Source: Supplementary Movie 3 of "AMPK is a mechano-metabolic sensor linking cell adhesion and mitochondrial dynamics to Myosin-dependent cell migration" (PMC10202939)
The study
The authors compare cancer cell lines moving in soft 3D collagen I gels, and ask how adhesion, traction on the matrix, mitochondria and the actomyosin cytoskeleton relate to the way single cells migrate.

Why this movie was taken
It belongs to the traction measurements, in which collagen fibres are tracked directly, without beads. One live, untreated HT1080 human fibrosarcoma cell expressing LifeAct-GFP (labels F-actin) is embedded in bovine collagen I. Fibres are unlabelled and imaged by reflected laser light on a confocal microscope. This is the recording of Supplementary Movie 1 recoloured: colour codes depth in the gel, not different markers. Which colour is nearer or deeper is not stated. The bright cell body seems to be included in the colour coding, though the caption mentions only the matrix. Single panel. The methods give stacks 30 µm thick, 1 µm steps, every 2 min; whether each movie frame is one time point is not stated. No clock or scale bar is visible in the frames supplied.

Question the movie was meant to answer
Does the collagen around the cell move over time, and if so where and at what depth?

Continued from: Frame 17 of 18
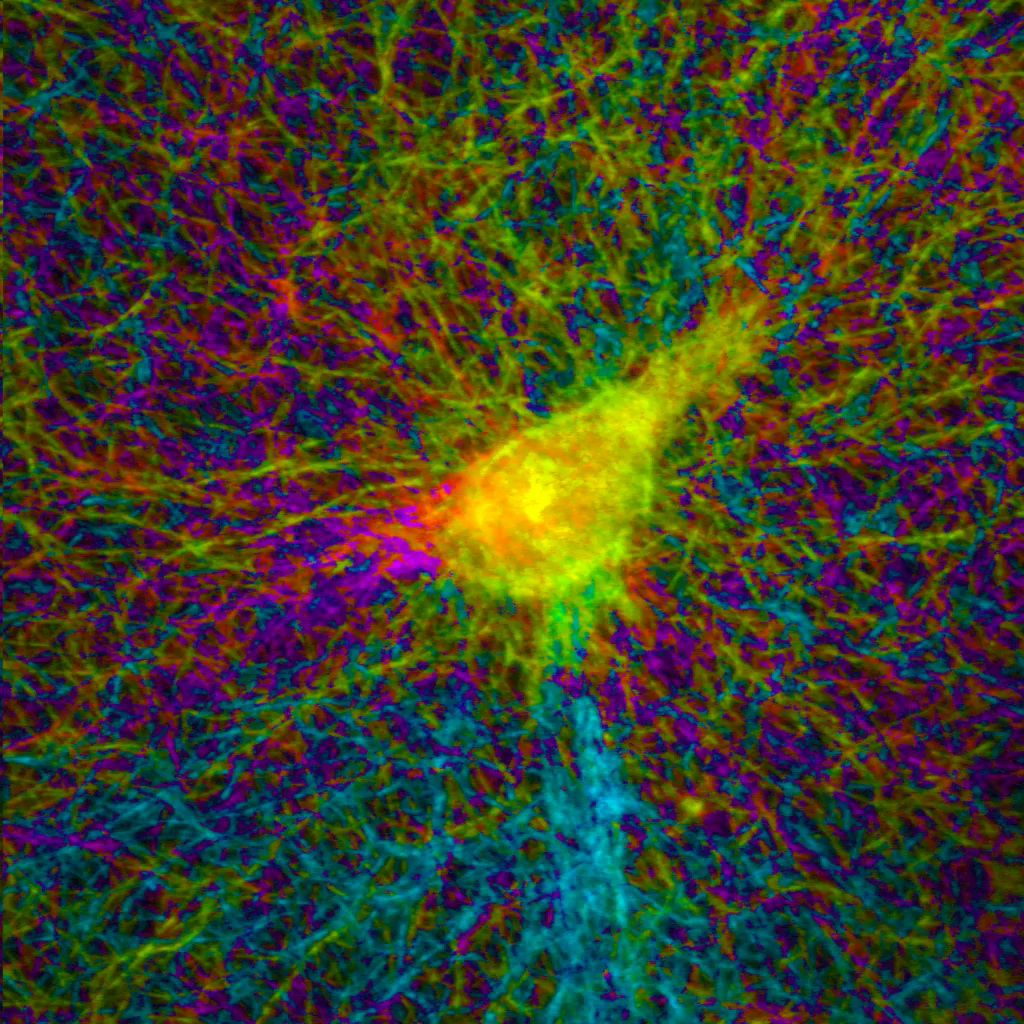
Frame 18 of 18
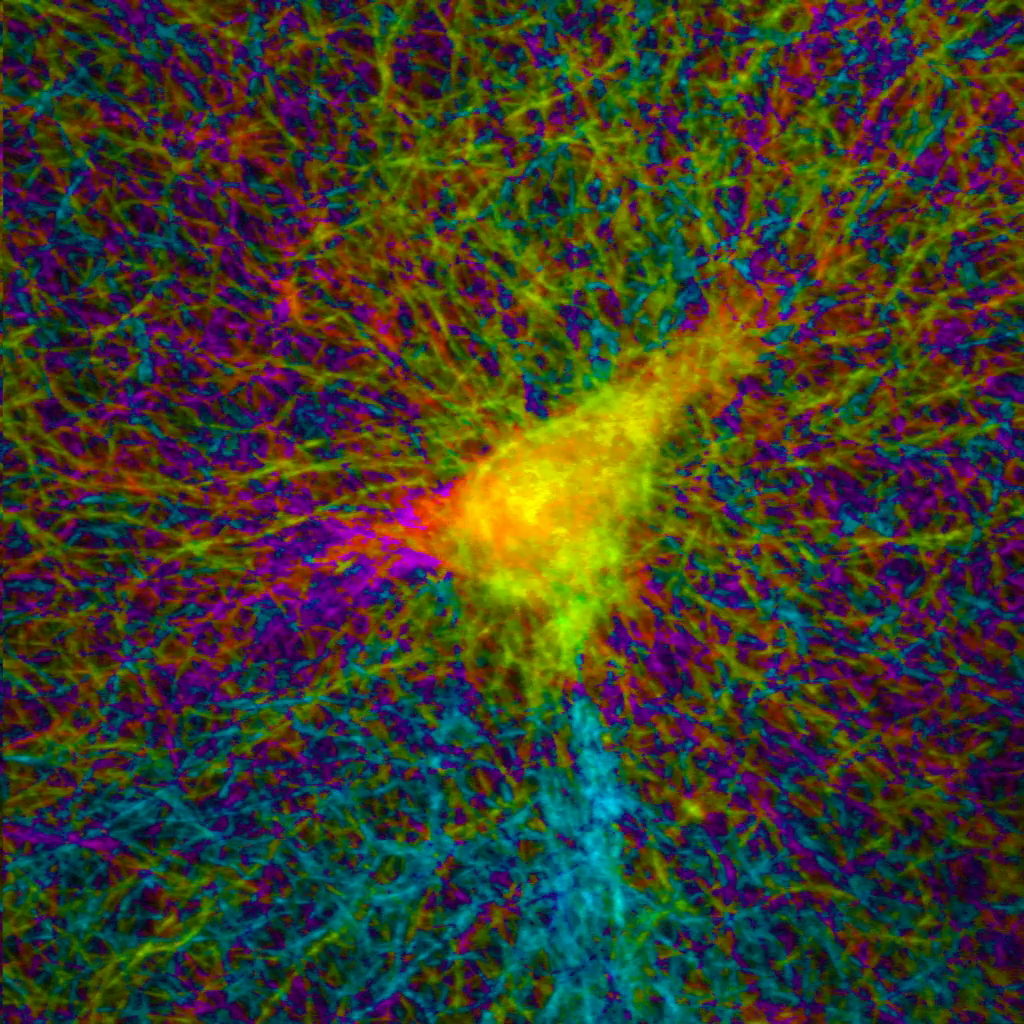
The recoil has ended and the matrix settles: in this last step the fan, the gap and the surrounding fibres move by no more than about 0.3 µm beyond the field's own shift. An elastic release that is complete within two or three frames, with no return toward the cell, fits a link that stays broken.

The cell's flank now shows a tapered extension aimed at the remaining bundle, replacing the separate spikes. This could be a new protrusion following the old track, cortex drawn out by a surviving tether, or collagen strands gathered together against the cell. The image does not report actin, and a faint gap persists, so I cannot tell reconnection from tidying of the broken end.

The slender arm keeps its width and roughly its reach. It and the body shift further toward the opposite arm's depth while surrounding fibres hold theirs, and the short stub there sharpens into converging strands, consistent with that anchor bearing load.

Over the movie, the collagen is drawn in toward the cell, most strongly beyond the slender arm, by nearly 3 µm, and along the bundle. Only the bundle gives its displacement back.

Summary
HT1080 cells grip collagen through integrins, extend by actin assembly and contract with myosin II. This fibrosarcoma cell had two arms at different depths and a flank joined to a dense collagen bundle, and it contracted toward its centre with little net migration. If the frames follow the 5-minute clock of the companion recording, whose time points match these frames, the movie covers about 85 minutes.

By frame 5 the slender arm had extended and the opposite arm had shortened. By frame 9 the body had filled the slender shaft, but the tip stopped gaining ground. From frames 9 to 14 the slender arm shortened and the body rounded, probably by cortical contraction. Meanwhile the gel converged on the cell, with clear inward steps between frames 5 and 6 and between 12 and 14. From frame 15 to 17 the bundle frayed and parted, and the collagen beyond it recoiled.

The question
Yes. Fibres around the cell move inward by up to about 3 µm after drift is allowed for. The movement is largest beyond the slender arm, smaller elsewhere and weakest far from the cell beside the opposite arm. It also falls with distance from the cell, as expected of a pull by the cell rather than uniform gel shrinkage. Strands on the side between the two arms become more radial toward the body. The fibres beyond the slender arm lie at several depths around its level; the bundle and its fan lie at a different depth, on the other side of the body's level from the opposite arm. The fan is drawn in and aligned until frame 14, then moves out by about 2.5 µm by frame 17, while strands nearer the cell move toward it. This recoil is the best evidence that the matrix was under tension. Absolute depth and force cannot be read here.

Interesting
1. The bundle parts along its length, leaving strands on the cell. The weak point may lie within the collagen rather than at the cell's adhesions; I am moderately confident. Imaging paxillin with the fibres, and repeating with a crosslinked gel or a protease inhibitor, would test it.

2. Both arms shorten between frames 6 and 14, yet the gel keeps moving inward. Small remaining adhesions may carry a large load, or the gel may keep its deformation. I have moderate confidence in the movement and low confidence in the cause. Inhibiting myosin II at the end and measuring how far the fibres return would separate tension from lasting remodelling.

3. The body and slender shaft change depth between frames 14 and 18, when most surrounding fibres keep theirs. The cell may be pulled through the gel by the opposite anchor once the bundle fails. I have low to moderate confidence, because the shaft also dims and the depth code follows whatever is brightest. Tracking the nucleus in the original stacks, then cutting that anchor by laser, would test it.

